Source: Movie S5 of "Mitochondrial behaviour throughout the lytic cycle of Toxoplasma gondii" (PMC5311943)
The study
The authors image the single mitochondrion of Toxoplasma gondii tachyzoites, the fast-replicating stage of this parasite, which must live inside a host cell to grow and divide. They compare its shape and position at different steps of the lytic cycle: inside the host cell, outside it, moving, invading and after entry. Parasites are grown in human foreskin fibroblasts.

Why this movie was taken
It follows one parasite that has recently invaded a new host cell, by time-lapse fluorescence microscopy. Green is 215430-YFP, an endogenously tagged protein marking the mitochondrial periphery. Magenta is IMC3, a marker of the parasite pellicle, which outlines the cell. No drug treatment is mentioned. The left panel is greyscale and appears to be the mitochondrial signal alone; the right panel is the merge. The printed clock runs from 00:00:00 to 24:00:00, probably hours:minutes:seconds, though the units are not stated. Scale bar 2 µm.

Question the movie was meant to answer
What do the shape and position of the mitochondrion, and the parasite itself, do over time after entry into a new host cell?

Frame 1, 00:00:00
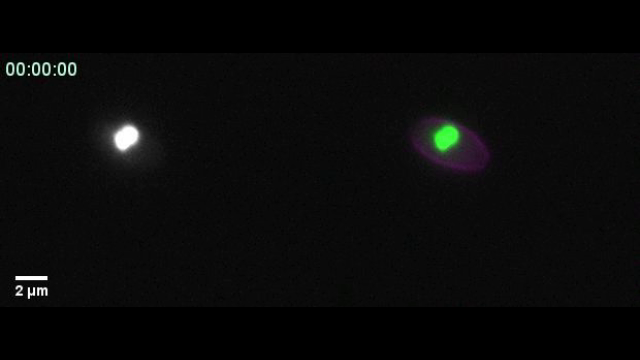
A Toxoplasma tachyzoite carries one mitochondrion, and here that organelle is collapsed into a compact mass about 1.5 µm across inside a parasite about 5.5 µm long. The parasite's shape comes from its pellicle, the plasma membrane plus the inner membrane complex and its supporting protein meshwork, to which IMC3 belongs; IMC3 traces a single oval with no daughter outlines visible inside it. The host fibroblast and the vacuole the parasite should now occupy are unlabelled, so its intracellular position rests on the experimental description.

In established intracellular tachyzoites, the mitochondrion usually forms a lasso running around the cell periphery, with stretches lying close to the pellicle. Outside the host it commonly retracts into shorter or collapsed forms, so the compact shape here is probably carried over from the extracellular period. Collapse can also accompany stress or damage, and one frame cannot exclude that. The 215430-YFP mass sits toward one end and against one side, leaving most of the periphery without visible mitochondrion; saturation hides any fold or small loop within it.

The experiment asks whether this mitochondrion re-extends along the pellicle once the parasite is inside a new host, how soon, and whether the parasite then grows and divides.

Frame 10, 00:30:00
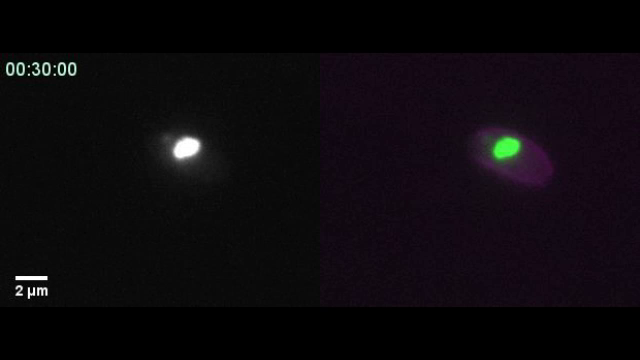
The mitochondrion remains collapsed half an hour into the recording, so being inside a new host has not yet triggered its spread along the pellicle. The 215430-YFP mass is still about 1.5 µm across, beside the same flank and toward the same end of the parasite, though its two-lobed outline has become a smoother oval turned slightly within the cell. That suggests the organelle can shift or refold without unfolding. A faint signal now lies between the mass and the nearer end; it could be a thin first extension, but IMC3 is also less sharp, so a change of focal plane may simply have revealed it.

The parasite itself has moved about 4 µm while keeping its orientation, its length of about 5.5 µm and a single outline with no daughters. It was probably carried by its host's cytoplasm or by stage drift; with no host landmark, active movement cannot be ruled out.

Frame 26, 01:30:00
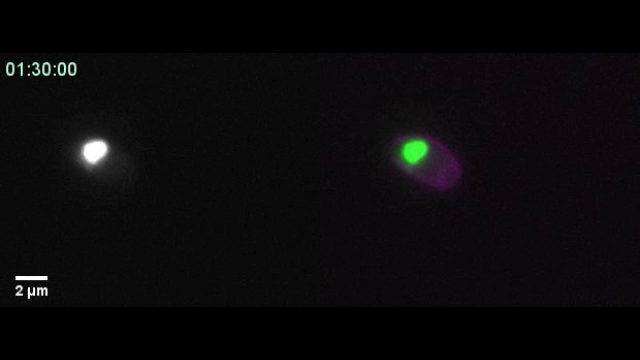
The mitochondrion stays collapsed at 90 minutes, so re-extension along the pellicle has not visibly begun. The 215430-YFP mass is still about 1.5 µm across, now blunter and slightly tapered, and it lies closer to the same end of the parasite. It may have slid or refolded as one body, although a small roll or tilt of the parasite could also shift its apparent position. The faint signal between the mass and that end is no longer distinguishable, which weakens my earlier suggestion of a first extension.

The parasite has been displaced nearly 6 µm while its long axis kept about the same direction. Toxoplasma glides at around a micrometre or more per second, so this small net shift fits passive carriage or stage drift better than sustained gliding, though sparse sampling could miss brief bouts. IMC3 still outlines one oval, perhaps slightly shorter and stouter, with somewhat stronger signal at the end away from the mitochondrion but no clear daughter buds.

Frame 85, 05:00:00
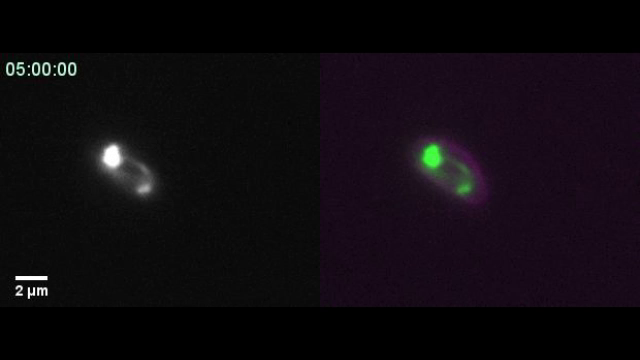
The mitochondrion has begun to unfold, drawing a thin tubule out of the collapsed mass and running it toward the opposite end of the parasite. The organelle was still compact at 03:00, and blur at 03:30 could have hidden a faint tubule; by 04:00 one about 2.5 µm long had emerged and hooked round near the far end. A mass with one tail is the 'sperm-like' shape known from parasites leaving a host, so recovery here passes back through that intermediate. By 05:00 the 215430-YFP signal traces a partial loop, with a thicker patch at the far bend and a faint strand apparently returning along the other flank. Whether that strand closes the loop is unclear.

The mass is somewhat smaller but still dominates, so the tubule is probably drawn from existing mitochondrion. Pellicle contacts may guide it: later work found that the outer-membrane protein LMF1 and the pellicle protein IMC10 help tether the lasso (PMC9845740). This recovery argues against irreversible damage, but it is late. In other work sperm-like mitochondria re-formed a lasso within about 20–30 minutes of imaging inside the host (PMC11486366). IMC3 still shows one parasite without clear daughter buds, so re-extension precedes any visible division.

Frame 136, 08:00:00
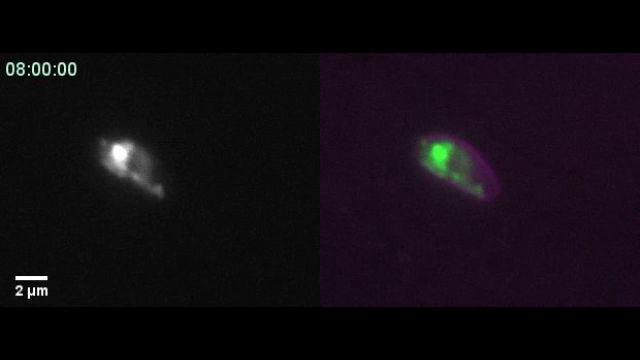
The mitochondrion keeps unfolding, but through repeated rearrangement rather than steady growth of one lasso. By 05:30 the loop looked closed, with a short tail reaching toward the far end. By 06:30 a branched region lay beside the mass, with a separate hooked tubule beyond it, and by 07:00 there was a ring about 1 µm across with a tail. Fusion, branching or sliding of tubules could produce these shapes, and so could parasite roll. Real remodelling needs no roll: in the same study's ten-second time-lapse, lassos reshape within a minute inside parasites whose outlines barely change, so half-hour sampling cannot follow one tubule.

The net change is clearer: the brightest part of the mass has shrunk to roughly 1 µm while 215430-YFP signal spreads around it, and the organelle's span has grown from about 4.5 to 5.5 µm. The mass is therefore probably feeding membrane into the extensions. At 08:00 one tubule follows one flank, while the opposite flank shows only diffuse signal, so a complete peripheral lasso is not established. The parasite has also started to lengthen, from about 5.5 µm through the first four hours to about 6.1 µm, so growth appears to resume as the mitochondrion unfolds. IMC3 still outlines one parasite without clear daughter buds.

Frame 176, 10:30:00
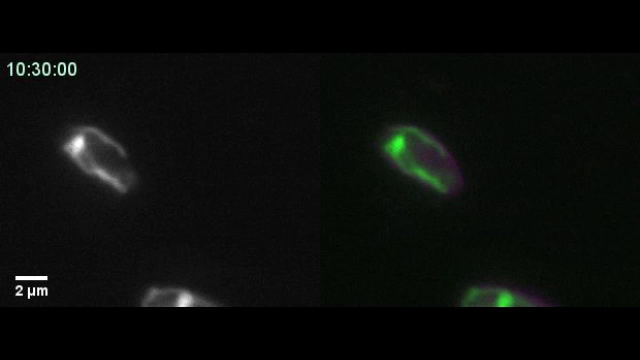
The mitochondrion now runs along both flanks of the parasite, closer to the peripheral lasso typical of established intracellular tachyzoites. At 08:30 a stalk from the mass forked into a small loop near the far end. By 09:00 the organelle looked thick and pinched, and by 10:00 it was lumpy with at least two bright patches. By 10:30 tubules sweep from a remaining mass of about 1 µm along opposite sides. Such swings suggest either real refolding or parasite roll turning one loop edge-on and face-on. The 215430-YFP signal is faint across a gap of about 2 µm at the far end, so the loop is open or closes out of focus.

A second parasite with an arched peripheral mitochondrion appears about 10 µm away. It is probably a neighbour brought into view as the field shifted, since sisters usually stay together in one vacuole and no division was seen. The founder's IMC3 signal is as strong above background as before, in an outline now about 6.3 µm long, and it shows no clear daughter buds.

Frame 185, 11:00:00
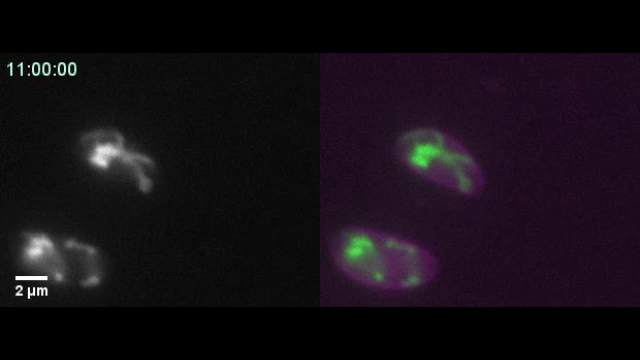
The mitochondrion stays extended but has not settled into a stable peripheral lasso. Its two flank tubules are replaced by a stalk that leaves the irregular mass, crosses the cell and forks near the far end, with one branch tipped by a small bulb, while a faint arch loops around the near end. Refolding and changed tubule contacts could produce this, as could a rolled parasite showing the organelle from another angle. The mass looks larger, about 1.5 µm, so partial re-gathering or overlapping strands are possible.

A second parasite, slightly longer than the first at about 7 µm, shows a similar state, with a mass at one end and patchy 215430-YFP signal around part of its periphery, so incomplete unfolding may not be peculiar to one cell. The two lie about 7.5 µm apart. If this is the neighbour seen at 10:30, it has moved nearly 10 µm relative to the founder in half an hour, more than shared field drift could give; separate vacuoles moving in host cytoplasm probably contribute. It could also be a different parasite. IMC3 shows no clear daughter buds in either.

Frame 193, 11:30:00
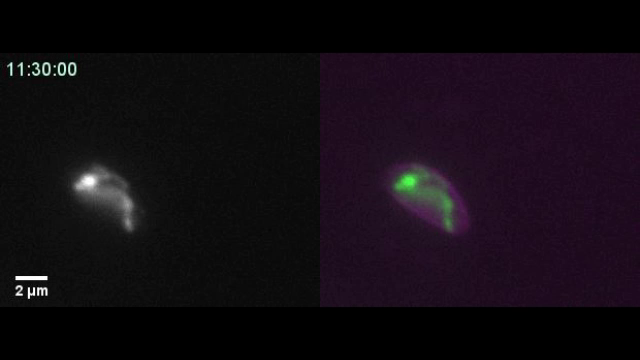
The mitochondrion has rearranged again while staying extended, so the apparent re-gathering at 11:00 did not lead to collapse. The mass has tightened to a bright core of about 1 µm, and in place of the fork a curved band runs from it to a beaded tail near the far end. A fainter strand arches from the mass and rejoins this band, enclosing a narrow gap. The organelle may therefore form a small closed loop with a tail, although a parasite seen from another angle could superimpose separate strands. The band's diffuse 215430-YFP signal is probably an out-of-focus tubule, and one flank still lacks a clear one.

The parasite has shifted about 2.5 µm, and its neighbour is gone from view. That shift alone would have left part of the neighbour in the field, so it probably moved independently or left focus, supporting separate vacuoles. Similar orientation and mass position make the remaining cell the likely original. IMC3 shows one outline, now about 6.5 µm long, without clear daughter buds.

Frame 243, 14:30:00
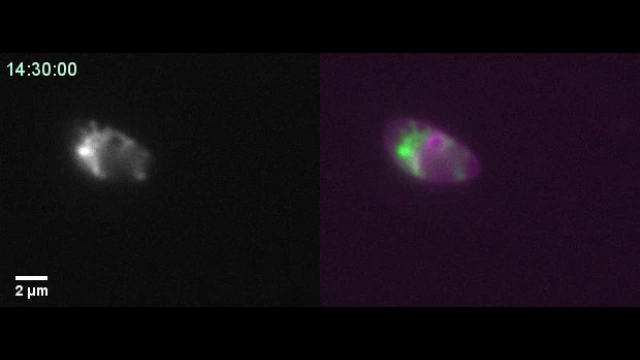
The parasite has started to divide: IMC3 builds two buds inside the mother pellicle. A hooked or ring-shaped patch about 1 µm across is already detectable at 14:00, and by 14:30 it is a clear ring with a second compact IMC3 body about 1.6 µm away, both much brighter than the mother. Tachyzoites divide by endodyogeny, in which two daughters assemble inside the mother, and IMC3 is strongly enriched in daughter buds (PMC5646244). The pair is therefore best read as two early buds seen at different angles.

The mitochondrion reached its most lasso-like state beforehand, following nearly the whole periphery at 12:00 and again at 13:30, though parts faded between. Short spurs projected from both ends of this loop by 13:30; by 14:00 the mass had opened into a broad, branched region, and at 14:30 215430-YFP signal skirts the ring and leaves its centre dark. Branching would fit preparation for inheritance, but mitochondrial entry into a daughter is not visible and normally comes late in budding (PMC11486366). The parasite has grown from about 6.3 by 3.5 µm to 6.7 by 4.0 µm, which fits pre-division growth.

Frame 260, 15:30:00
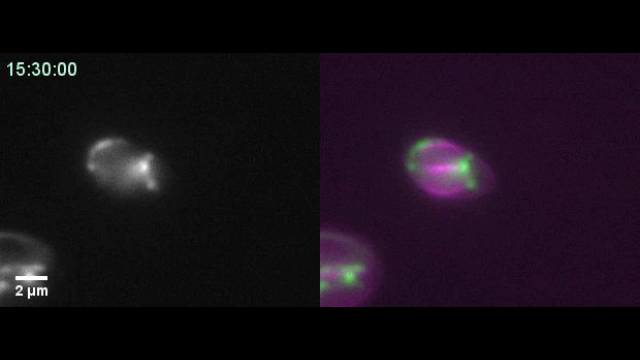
The parasite is now clearly dividing by endodyogeny, as the two small buds of 14:30 have grown into daughter scaffolds. By 15:00 IMC3 marked a compact body about 2 µm across with a bright bar through it, probably two small daughters pressed together. By 15:30 two curved outer walls and a bright midline, where the daughters' inner faces probably abut, span about 3.5 µm and nearly fill the mother's width. This fits daughter scaffolds extending quickly, although roll could exaggerate the change. The mother's own pellicle persists as a fainter outline beyond one end. Daughters assemble from apical to basal (PMC7289922), so that uncovered end is probably the mother's basal end unless the buds have shifted within her.

The 215430-YFP mass and its branches now sit toward that same end, so the mitochondrion has refolded or the parasite has turned. An arc still follows the other end, outside the daughters. The branches are positioned to enter the daughters' open basal ends, but entry is not resolved. A parasite re-entering view has a central IMC3 streak beside mitochondrial branches, so it may be dividing too.

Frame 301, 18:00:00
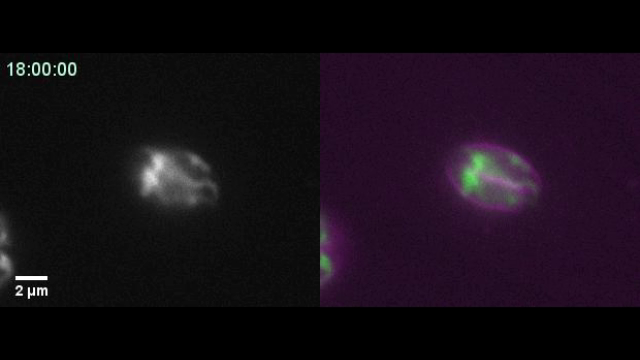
The two daughters have taken over nearly all of the mother, and the mitochondrion has probably entered at least one of them. By 16:00 the fainter maternal outline beyond the daughters was gone, and IMC3 instead showed one outer oval split by a midline, as expected when daughter scaffolds reach full length and the mother's inner membrane complex is dismantled. The outline stayed near 19 µm² through 16:30, so the daughters first partitioned existing volume; by 18:00 it had reached about 23 µm², at roughly 6.4 by 4.8 µm, so the pair was growing or flattening.

From 16:00 215430-YFP lay on both sides of the midline, but that alone does not show inheritance. In the same study's dividing parasites, the mitochondrion still encircles both daughters from outside at this midline stage. At 16:30 much of the signal here likewise followed the rim of the pair. By 17:30 one half held a slender loop about 3 µm long, one arm under its outer wall and the other near the midline. This is the first good evidence of mitochondrion inside a daughter; the other half's signal was diffuse, probably out of focus.

At 18:00 a mass straddles the midline at one end, with branches in both halves. The sisters may still share mitochondrion there, but overlap could mimic continuity. Separation of cells or organelles is not yet resolved.

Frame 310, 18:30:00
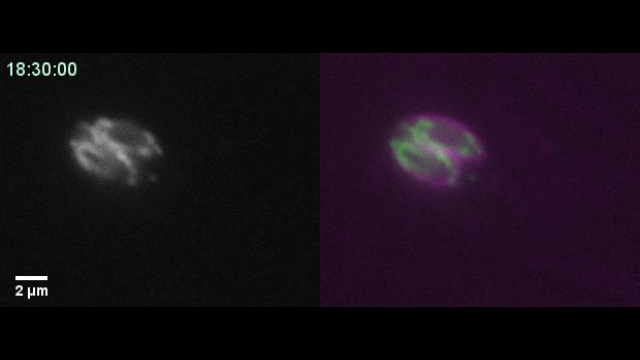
The daughters are beginning to separate, and the mitochondrion has spread out of its mass into both. IMC3 now shows a clear notch at the end away from the former mass, where the two cells taper to separate tips about 2 µm apart, while the other end still looks joined. In endodyogeny sisters normally stay linked by a bridge at their basal ends (PMC7289922), which would make the notch apical. Yet the mother's last uncovered pellicle lay toward this same side at 15:30, which suggested a basal end, so unless the parasite turned in between, polarity is unresolved.

The 215430-YFP mass that straddled the midline has become a thick strand along it, with a small closed loop in one daughter and patches near the other's tip. This could be membrane drawn out along each daughter's pellicle, or the same network in a different focal plane. The strand may still bridge the sisters, so mitochondrial scission is not shown. A faint spot lies just outside the notch, as one did beyond this end at 17:00; it could be a discarded fragment, which occurs in this division, or part of an out-of-focus branch. The pair's displacement of about 4 µm, with orientation kept, fits drift or passive carriage.

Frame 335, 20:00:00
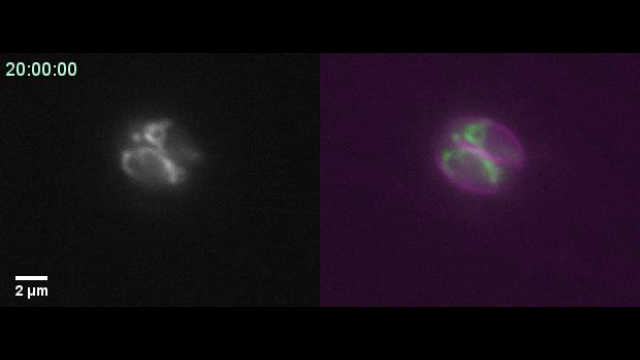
Each daughter now organises its own share of mitochondrion along its own pellicle, which suggests that inheritance is nearly complete. At 19:00 one daughter carried an arched tubule about 3 µm across beneath its outer wall, with thickened ends. A dark gap of about 0.5 µm separated it from its sister's 215430-YFP mass, the best sign so far that the organelle has been cut, although a thin or out-of-focus bridge could remain. By 19:30 the first daughter's tubule ran beside the midline and hooked near one tip. By 20:00 its sister held an almost closed loop, while its own signal was a small triangular loop at the former mass end plus haze. Refolding within each cell or a change of focal plane best explains these swings, because the sharp IMC3 midline stays in view and the pair as a whole cannot have rolled far. The two mitochondria appear to touch at the midline at 19:30 and 20:00, so scission remains unproven.

IMC3 shows two outlines meeting along a continuous midline, and the pair is rounder, about 5.5 µm across the midline against about 5 µm at 18:00, probably through daughter growth. The faint spot beyond the notch has gone, leaving its identity unresolved.

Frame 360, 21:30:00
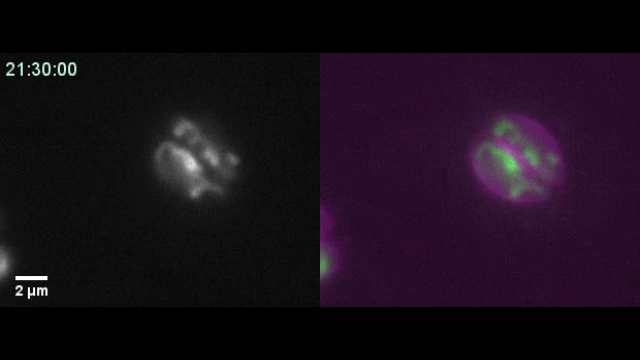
Each daughter now appears to run its own mitochondrion, and one of them briefly shows the lasso the founder took about 12 hours to form. At 20:30 that daughter held a hooked tubule and a separate-looking spot near one tip. By 21:00, 215430-YFP traced a lasso 4–5 µm long, one arm under its outer wall and the other along the midline, open by under 1 µm at that tip. By 21:30 it appears as patches. The pair has not rolled, since the IMC3 midline holds its place, so the lasso has more likely remodelled or moved partly out of focus. In the same study's ten-second time-lapse, lassos break into patches and re-form within a minute inside parasites that stay still. Brief fragmentation is also possible.

Its sister's near-closed loop became a mass plus a strand, then an arc with a thick midline arm and a forked end. The two organelles still met near one end of the midline at 21:00, but a dark gap along most of it at 21:30 strengthens the case for scission, although a basal bridge could be out of focus.

IMC3 still shows two pressed-together cells, slightly wider as a pair. At 20:30 a neighbouring vacuole also held two facing mitochondria, so its parasite had probably divided too.

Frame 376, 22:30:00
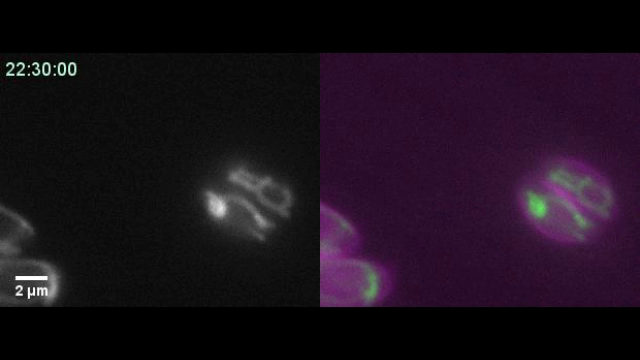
Each daughter keeps remodelling its own mitochondrion, and the two organelles now look separate. One daughter's 215430-YFP patches had become a continuous tubule about 3 µm long by 22:00, with a fainter strand under the outer wall. By 22:30 it formed a closed ring nearly 2 µm across with a ladder-like extension. Such rapid recovery makes lasting fragmentation unlikely, although fission followed by refusion between frames remains possible.

Its sister had a thick arm along the midline at 22:00, but by 22:30 carried a mass just over 1 µm across with thin tubules. This resembles the founder's partly unfolded state, so lasso arms may re-gather; a loop seen end-on could also look like a mass. The dark midline gap persists in both frames, strengthening the case for scission.

IMC3 shows no clear new buds. Two neighbouring parasites have 215430-YFP along much of their visible peripheries, and the pair moves relative to them, as expected for separate vacuoles.

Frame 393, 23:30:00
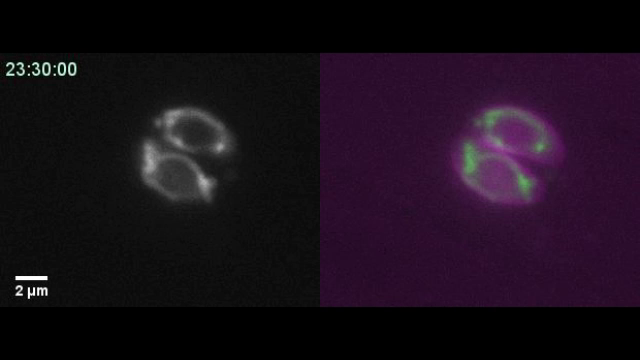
Both daughters now carry their mitochondrion as a peripheral lasso at the same time, the clearest sign yet that each inherited enough organelle to rebuild the usual intracellular form. At 23:00 one daughter had a nearly closed loop leading from its mass, while its sister had a fainter arch with thick ends. By 23:30 215430-YFP traces an almost complete ring about 4 µm long in the sister, and the first daughter's mass has become a thick patch at one end of its loop. Membrane is probably being redistributed along the pellicle, although loops already present may have come into focus.

Signal bridged the midline near the mass at 23:00, but a dark gap separates the loops at 23:30. Scission therefore remains likely, with the earlier contact probably overlap. Thickened, spurred loop ends recall the founder before budding, yet IMC3 shows no clear new buds. IMC3 also shows the sisters splayed at one end and still close at the other. A pair held by its basal bridge would look like this, but the ends are unmarked, so which is basal remains a guess.

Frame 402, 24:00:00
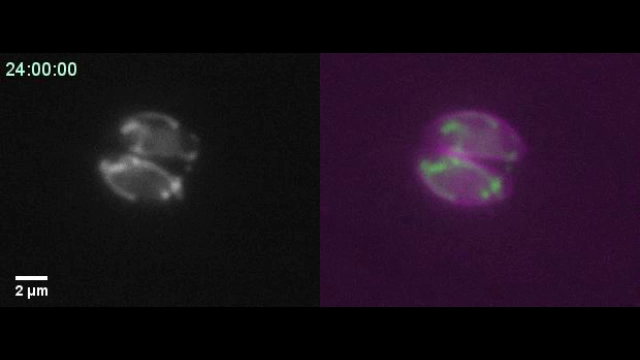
The daughters keep their mitochondria peripheral to the end of the recording, but neither lasso is static. In one, 215430-YFP still follows the midline and outer wall, with thick patches at both ends and a gap of nearly 2 µm in the outer arm. In the sister, the near-complete ring of 23:30 now appears as a hooked piece, a thin outer arc and faint patches near the splayed tip. Haze across this cell suggests that the rest has moved out of focus; remodelling within the cell can do that without the pair rolling, and local opening is possible. The organelles come close at one point on the midline, leaving scission likely but unproven.

Over 24 hours, the founder's collapsed mitochondrion unfolded after several hours, became peripheral before budding and was inherited by two daughters. IMC3 shows no clear second round of buds. One tachyzoite cycle takes about 8 hours (PMC2928733), and in other live imaging two mitochondria were fully distributed to the daughters a mean of 220 minutes into recordings begun 30 minutes after infection (PMC11486366). Here that state took some 17–19 hours, so this lineage is slow, perhaps from delayed recovery or imaging stress.

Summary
A Toxoplasma tachyzoite has one mitochondrion, which it must arrange within its pellicle and share between two daughters built inside it. From 00:00 to 03:00 the organelle stayed collapsed in a mass about 1.5 µm across, and the parasite stayed about 5.5 µm long. By 04:00 a tubule had emerged, giving a sperm-like shape, and by 05:00 it traced a partial loop. The mass then shrank as branches, rings and flank tubules came and went, and 215430-YFP followed nearly the whole periphery at 12:00 and 13:30. Meanwhile the parasite grew to about 6.7 by 3.8 µm. Tethering to the pellicle probably guides the unfolding, although tethers were not imaged.

IMC3 marked a bud from 14:00 and two by 14:30; by 15:30 two daughter scaffolds nearly filled the mother's width. By 16:00 the mother's outline had gone, and by 17:30 a mitochondrial loop lay within one daughter. One end of the pair was clearly split from 18:30. From 19:00 dark gaps suggested mitochondrial scission, though later contacts leave it unproven. Both daughters carried near-complete lassos at 23:30 and still had mainly peripheral mitochondria at 24:00.

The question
The movie answers this partly. After entry, this parasite's mitochondrion unfolded from a collapsed mass (00:00:00) through an extended, branched form (08:00:00) to a nearly complete peripheral loop (12:00:00 and 13:30:00). The parasite then divided (14:00:00 to 18:30:00), and both daughters acquired their own lassos (23:30:00). This sequence is clear, as is the order: extension before visible budding.

The exact delay after invasion is unclear because entry was not filmed and the clock units are inferred. If they are hours, this cell is slow: in other work the lasso returns almost immediately after re-invasion (PMC7018656), or within 20–30 minutes of imaging from a sperm-like start (PMC11486366). Half-hour sampling and focus obscure individual shape changes and the moment of scission. One lineage cannot show typical timing, and the movie does not establish that host entry caused the recovery.

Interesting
1. Mitochondrial recovery and parasite growth were delayed together. The outline stayed near 5.5 µm for about four hours, lengthened as the first tubules appeared, and budded only after the organelle became peripheral. Unfolding may permit growth, or both may reflect general recovery. It is unlikely to be strictly required for budding, because parasites lacking LMF1 mostly keep retracted mitochondria yet still divide, with daughters sometimes left without a mitochondrion (PMC7018656). Following many invasions, with and without LMF1, would test the link.

2. The lasso kept opening, branching and closing, in the daughters as well as the founder. It is probably a dynamic structure whose pellicle contacts are remade. Roll of the pair is a weak alternative after 15:30, because the IMC3 midline stayed in view, and the study's ten-second time-lapse shows lassos reshaping within a minute in parasites that hold still. Roll of the single founder is not excluded. Fast three-dimensional imaging would separate focus from remodelling.

3. The parasite's polarity is puzzling. At 15:30 the uncovered part of the mother and the mitochondrial mass shared one end, as expected for a basal end, yet the daughters later split toward that same side. The parasite may have turned, or the sisters may have been held elsewhere than at a basal bridge. My confidence is low. A labelled apical end or basal ring would settle it.

